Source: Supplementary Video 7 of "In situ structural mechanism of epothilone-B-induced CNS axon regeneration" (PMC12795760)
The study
The authors cut axons of cultured thalamus neurons from embryonic (E15.5) mice, add the microtubule-stabilising drug epothilone B (EpoB), and examine by light and electron microscopy how the axons respond.

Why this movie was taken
To follow microtubule plus ends in living cut axons. Neurons carry EB3-mScarlet-I (red), delivered by lentivirus; EB3 labels the growing plus ends of microtubules. Axons were cut on day 8 in culture and treated with EpoB (normally 1 nM). Four panels side by side, apparently the same field, are labelled 10, 30, 60 and 120 mins (presumably after cutting and EpoB). Each panel is its own short recording with a clock in seconds (0 in the first frame, 84 in the last usable one); images were taken every 4 s. Dotted white lines mark the cut sites; the white arrowheads are not explained. The caption mentions axons with or without axotomy, but no uncut panel is labelled in the frames seen. Airyscan confocal; scale bar 10 µm.

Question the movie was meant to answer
Where is EB3 signal found in the cut axons, how does it move, and does this differ between the time points?

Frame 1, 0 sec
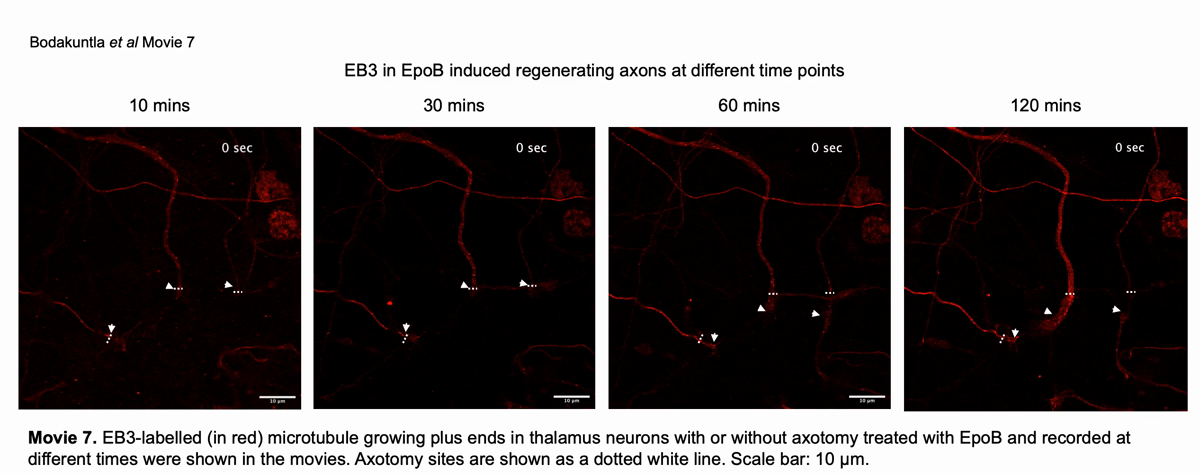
These are cultured thalamic axons whose shafts are packed with microtubules, the polymers that support the axon and serve as tracks for transport. EB3 binds the growing plus end of a microtubule and leaves as the lattice matures, so EB3-mScarlet-I normally reports active assembly as moving comets; at high expression it can also coat the lattice. In axons, most plus ends are known to point away from the cell body. Cutting exposes these ends, and a severed axon must reseal and rebuild a tip before it can regrow. EpoB stabilises microtubules, so the experiment asks where polymer still grows in the stump and whether that growth advances past the cut.

The thick axon has rebuilt far more by 120 min than earlier: EB3 reaches about 2–3 µm past its cut at 10 and 30 min, about 5 µm at 60 min, and about 15 µm at 120 min, where a broad, curved extension ends in a faint fan. Microtubules have probably entered a regrowing tip. The lower-left axon has not advanced in the same way, because its small fork lies about 4 µm past the cut in every panel, already at 10 min. A thin strand joins the thick and right-hand cuts at 30 and 60 min but not at 10 min, so it may be a new sprout. The right axon has EB3 beyond its cut at 60 and 120 min, of uncertain origin. A single frame cannot show whether EB3 moves as comets.

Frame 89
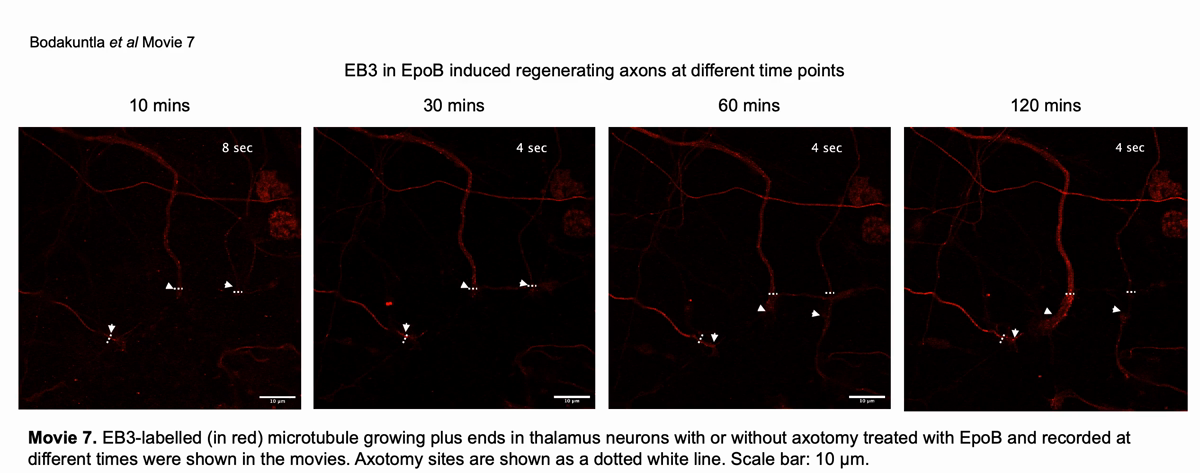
The cut axons probably go on assembling microtubules behind the injury, because EB3 puncta in the thick and lower-left shafts at 10 min shift toward the cut by about 0.6 µm between images, or 0.15 µm per second. That is a normal pace for a growing plus end: EB3 comets average about 0.08 µm per second in regenerating adult mouse neurites [PMC12876149] and 0.08–0.16 in zebrafish sensory axons [PMC5397401]. They ride on a dimmer, continuous signal that is probably lattice-bound or free EB3. Three images are few, so the direction needs confirming, but it is the one expected if plus ends point away from the cell body.

The tips themselves gain no measurable ground in these 4–8 s, which fits regrowth of roughly 15 µm in two hours, only hundredths of a micron in this interval. At 120 min, a thin strand hangs off the thick axon's new end and bends between images, as an exploring filopodium would. The fork past the lower-left cut keeps its shape at every time point.

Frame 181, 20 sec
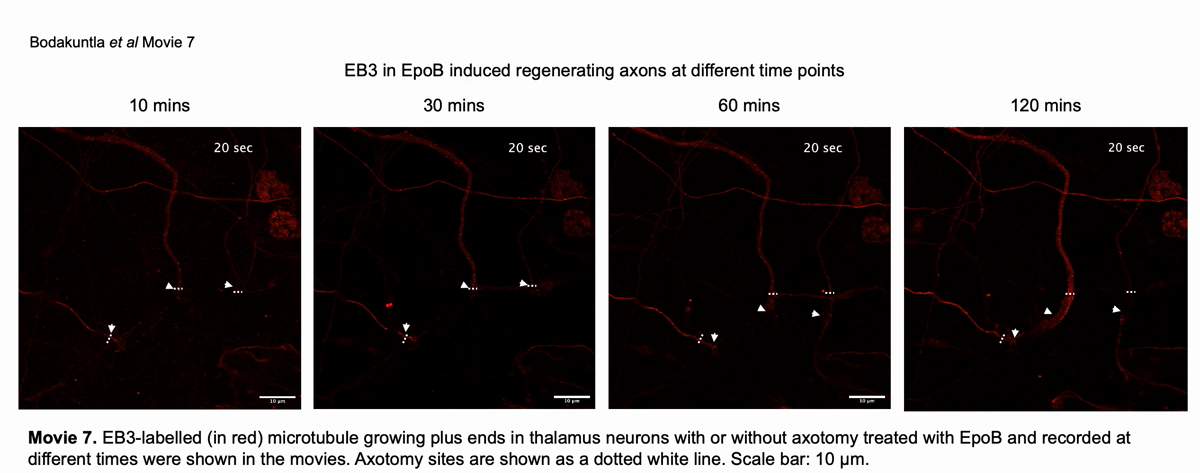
Microtubules are growing toward the cuts in several panels, and single EB3 comets can now be followed. At 10 min, one comet in the lower-left axon runs steadily about 2 µm toward its cut over these 12 s, and puncta in the thick axon drift the same way at about 0.1–0.2 µm per second at all four times. The stump therefore still has assembling plus ends that point distally, as in an intact axon. The uncut axon crossing the field is a useful comparison: its comets run the opposite way across the field at a similar 0.11–0.16 µm per second from 30 min on, presumably away from its own cell body, so stage drift cannot explain the motion.

The regrown end of the thick axon at 120 min is grainy with EB3, and this grain too shifts toward the front, although many overlapping microtubules blur single tracks. Its front is a broad, faint fan with fine strands, like a growth cone. High doses of microtubule stabilisers are known to suppress EB comets, so continued comets here fit a low EpoB dose that leaves assembly running.

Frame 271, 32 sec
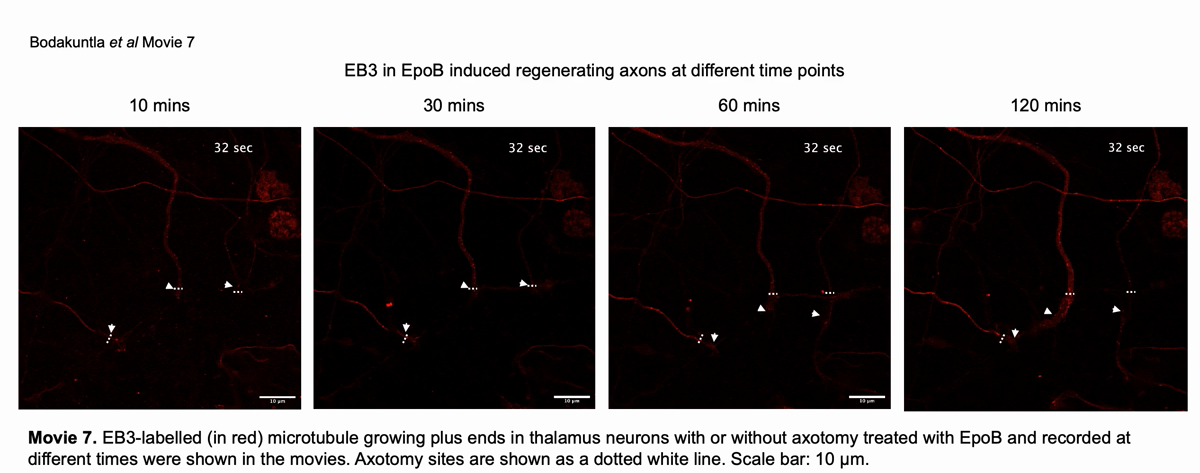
The regrown end of the thick axon at 120 min appears to be remodelling its growth cone: the faint fan along one side of the front loses about half its EB3 over these 12 s while the core keeps its signal, so the tip tapers into a wedge aimed at the lower-left stump. Microtubules that had splayed into the fan probably withdrew or were gathered into the central bundle, which is known to precede consolidation of a growth cone into shaft. A tilt of the thin fan out of focus could look similar, but the neighbouring fork does not fade to the same degree.

EB3 comets continue behind the front. They run toward the cut in the thick and lower-left axons at about 0.13–0.19 µm per second, much alike from 10 to 120 min. At 30 min, a short strand a few microns long becomes clearer at the thick axon's cut end around 24–32 s, so the early stump may already be probing its surroundings. Below the right-hand cut at 120 min, some puncta begin moving toward the cut, not away from it.

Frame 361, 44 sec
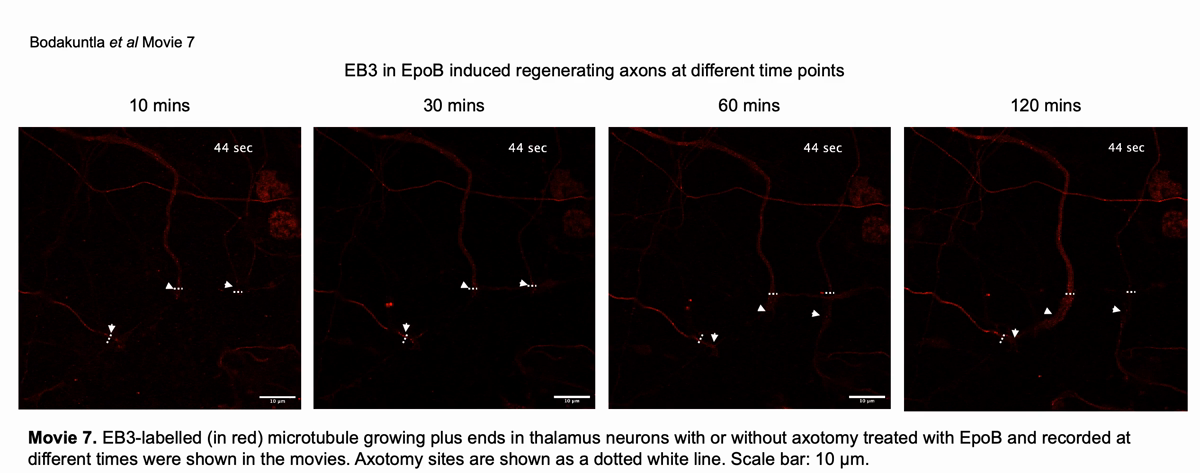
The thick axon's tip at 60 min sends out a fine strand: by about 40–44 s a thin line points from its front toward the lower-left stump, the same direction in which the larger extension lies in the 120 min recording. This is probably an exploratory filopodium or thin sprout carrying little EB3. A strand of similar width links the thick and right-hand cuts, and at 60 min a comet runs about 3–4 µm along it away from the thick axon by 44 s, so this link holds growing microtubules and is probably a side sprout rather than cutting damage.

The speed gap in the regrown end is informative. Comets at about 0.14 µm per second would cover nearly 2 µm in this interval, yet the tip averages only about 0.1–0.2 µm per minute over two hours. Most growing ends must therefore stop or shrink back before pushing the front forward, and advance is probably limited by membrane supply, actin and adhesion as well.

Below the right-hand cut at 120 min, comets run toward the cut. An ordinary regrowing stump, or its severed distal piece, should carry them away from it, so this process may belong to another cell.

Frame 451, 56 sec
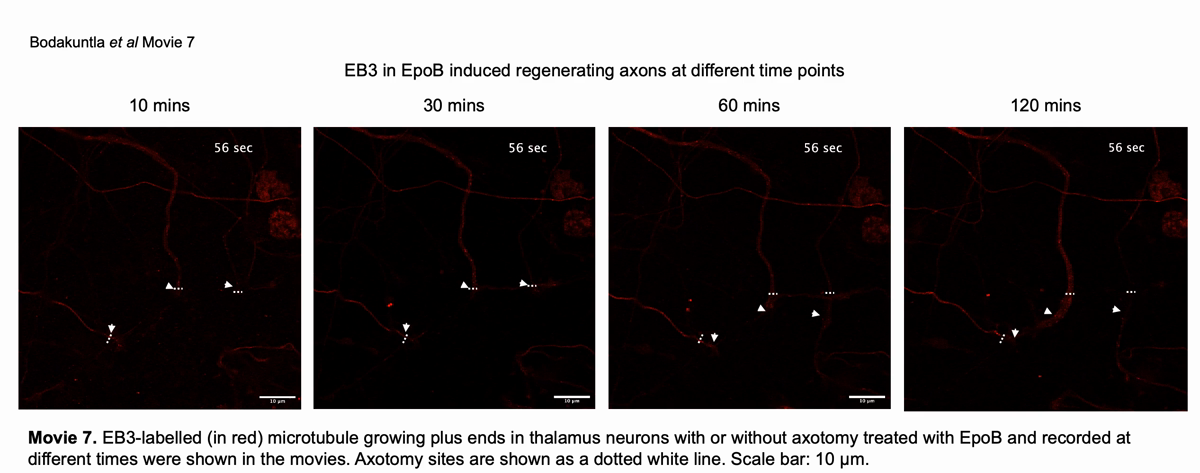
The thick axon's tip at 60 min keeps exploring: its fine strand lengthens to about 5 µm by 52–56 s, an advance of microns in seconds that is typical of a filopodium and much faster than the axon as a whole. The EB3-rich stump behind it does not follow, so the probe is not yet being consolidated.

Microtubules also keep growing toward the injury. At 10 min, a comet in the lower-left axon runs toward its cut at close to 0.2 µm per second, and at 30 min comets in the thick axon move toward the cut at about 0.13 µm per second. Assembly up to the cut therefore precedes any large extension. The fine strands past the lower-left cut at 30 min gain no ground and match the fork seen at the other three times, so they could be remnants of the severed segment or a stalled tip, but they are not a tip that grows over two hours. The whole 30 min field is slightly dimmer at 44–48 s, cut axons, uncut axon and cell bodies alike, so brightness changes there then say little about plus ends.

At 120 min the tapered tip holds its shape.

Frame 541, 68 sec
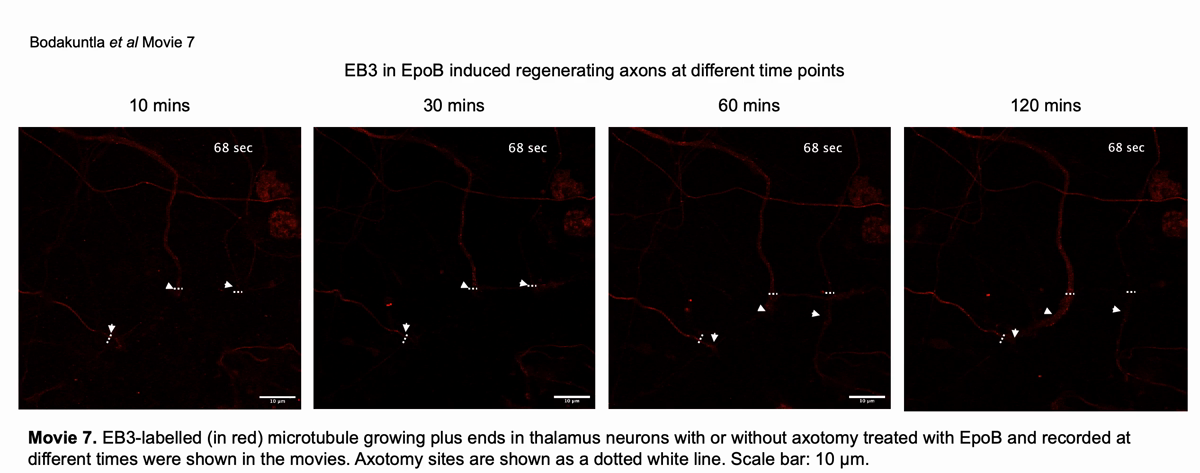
The two axons' ends are coming together at 120 min: EB3 in the narrow gap between the thick axon's tapered tip and the lower-left fork rises from about a quarter to a third of the level at the base of the extension, until a faint continuous band spans it. Microtubules have probably pushed on along the taper toward the neighbouring stump. A small focus shift around 52–56 s contributes to this, so contact between the axons is likely but growth across the gap is less certain, and fusion cannot be judged.

Behind the fronts, comets still move toward the cuts in the shafts at 10, 60 and 120 min, at about 0.1–0.2 µm per second, and the uncut crossing axon keeps its own opposite stream. At 60 min, the fine strand from the thick axon's tip reaches its greatest length near 60 s and then dims, so the probe may be retracting.

At 30 min, a bright pair of spots reorients within a small rounded body that a faint stalk joins to the lower-left axon. It is probably a bead or trapped debris, and it is not a comet, because it goes nowhere.

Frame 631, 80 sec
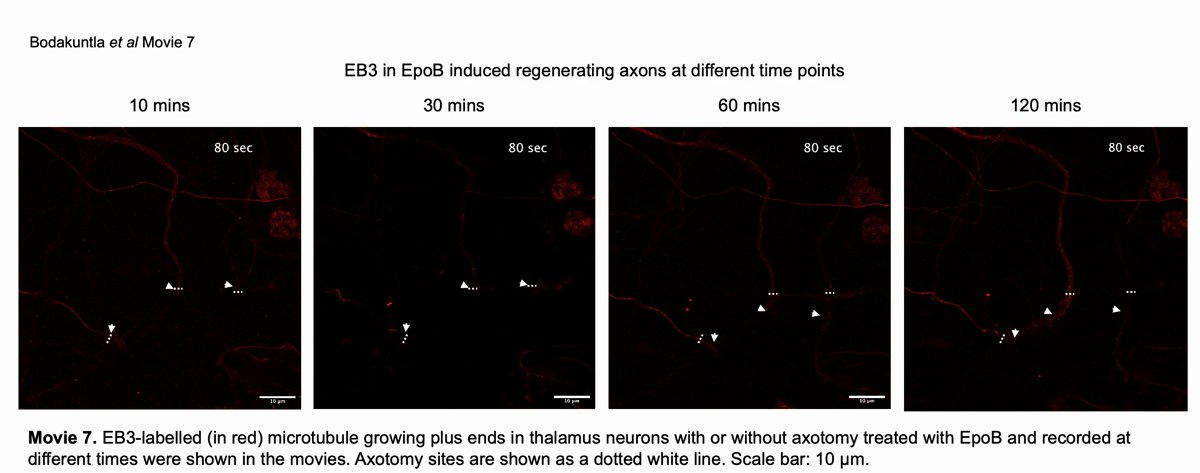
The cut axons probably did not lose their microtubules at 30 min, although EB3 in the thick axon falls by more than half between 68 and 76 s and does not recover by 80 s. The uncut crossing axon drops just as much at the same moment, while the two rounded, probably somatic, structures become slightly brighter. Loss of EB3 caps at the injury would spare an intact axon, and bleaching would dim the cell bodies too, so the focus has most likely moved up from the thin processes into the thicker cell bodies. The lower-left axon fits this, with one short piece still bright and the fine strands past its cut gone, which does not show that they retracted.

The loss concerns the end of the 30 min recording. The comets seen there earlier moved in a consistent direction, which defocus would not produce. At 10 and 60 min comets still run toward the cuts at about 0.1–0.15 µm per second. At 60 min the fine strand has faded from the thick axon's tip by 76 s, so it was short-lived. At 120 min the faint band between the tapered tip and the lower-left fork persists.

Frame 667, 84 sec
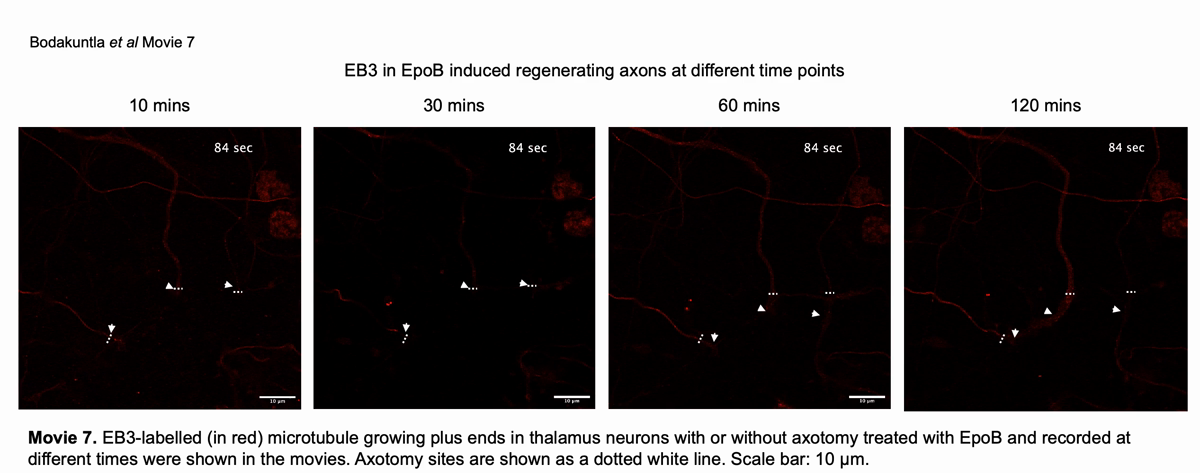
The cut axons end the recording much as they were 4 s earlier: no tip moves, and the EB3 grain in the shafts takes at most one more small step toward the cuts, by less than a micron. At 120 min the thick axon's end is a narrow wedge whose faint tip meets the lower-left fork about 20 µm past its own cut. It began the recording as a broad fan some 5 µm short of that, so the front has changed shape and probably extended, although bleaching and a small focus shift make its exact edge uncertain. Such a spurt would be far above the average of just under 0.2 µm per minute needed to cover 20 µm in two hours, and growth cones are known to advance in bursts.

The time points thus differ in how far EB3 reaches more than in how it moves. Comets run toward the cut at about 0.13–0.16 µm per second in the thick axon from 10 to 120 min, while polymer extends well beyond the cut only at the later times. Without an untreated cut axon, the movie cannot assign the regrowth to EpoB. At 30 min the thin processes remain out of focus.

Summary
Axons depend on microtubules for support and transport, and EB3 binds their growing plus ends. A cut axon must reseal and then rebuild a tip into which microtubules can extend. EB3 in the thick axon reaches about 2–3 µm past its cut at 10 and 30 min, about 5 µm at 60 min and 15–20 µm at 120 min, so microtubules have probably entered new axon mostly during the second hour. The lower-left axon does not gain: its fork lies about 4 µm past the cut from 10 min onward.

EB3 moves as comets toward the cut in the thick and lower-left axons at every time point, while the uncut crossing axon carries comets the opposite way, presumably away from its own cell body. Assembly is thus already running at 10 min, well before the long extension appears. The tips also remodel. At 60 min a fine strand reaches about 5 µm from the thick axon's tip and fades within about 40 s. At 120 min a broad fan narrows to a wedge that comes to meet the lower-left fork. Signal bleaches to about 35–60% in the thick axon at 10, 60 and 120 min, and at 30 min the thin processes lose focus after about 68 s while cell bodies brighten.

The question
The movie answers this largely. For location, the 0 s frames are the clearest: EB3 fills the shafts to the cuts and slightly beyond at 10 and 30 min, and occupies a long extension in the thick axon at 120 min. For movement, the 0–64 s frames show distally directed comets at 0.13, 0.16, 0.14 and 0.15 µm per second in the thick axon at 10, 30, 60 and 120 min, with no clear trend. Some can be followed for several microns. Motion in the 120 min extension is also toward the front, but crowded microtubules make its speed less certain (about 0.05–0.12 µm per second). Comet number could not be counted reliably. No untreated cut axon is shown, so EpoB's effect is untested here.

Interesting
1. The cut axons respond unequally although comets reach the cut in both: the thick axon extends 15–20 µm, while the lower-left fork stays where it was at 10 min. Assembly at the stump is therefore not sufficient for extension. The difference is clear, but there are only three cut axons. Count comets that cross the cut and relate them to extension, calibre and actin in many axons.

2. The thick axon's extension curves toward the lower-left stump and meets its fork. A faint, broken line already lies along this route at 10 and 30 min, and the 60 min strand points along it, so the axon could be following severed remnants or a neighbouring process. The route is clear, the cause a guess. Label membranes before cutting, and compare isolated with paired cuts.

3. Below the right-hand cut, EB3 spans roughly 18 µm at 60 and 120 min to join a bent process already present at 10 and 30 min. At 120 min its comets run toward the cut, at about 0.2 µm per second, opposite to a regrowing stump or its severed distal piece. It may be another cell's process growing in along the old path; at 60 min the direction is mixed. Confidence is moderate. Label the two cells in different colours and image z-stacks.

4. A thin strand joins the thick and right-hand cuts at 30 and 60 min, is not visible at 10 min and is faint at 120 min; comets along it move away from the thick axon. It is probably a transient side sprout. Continuous imaging from 10 to 30 min would show which axon it leaves.

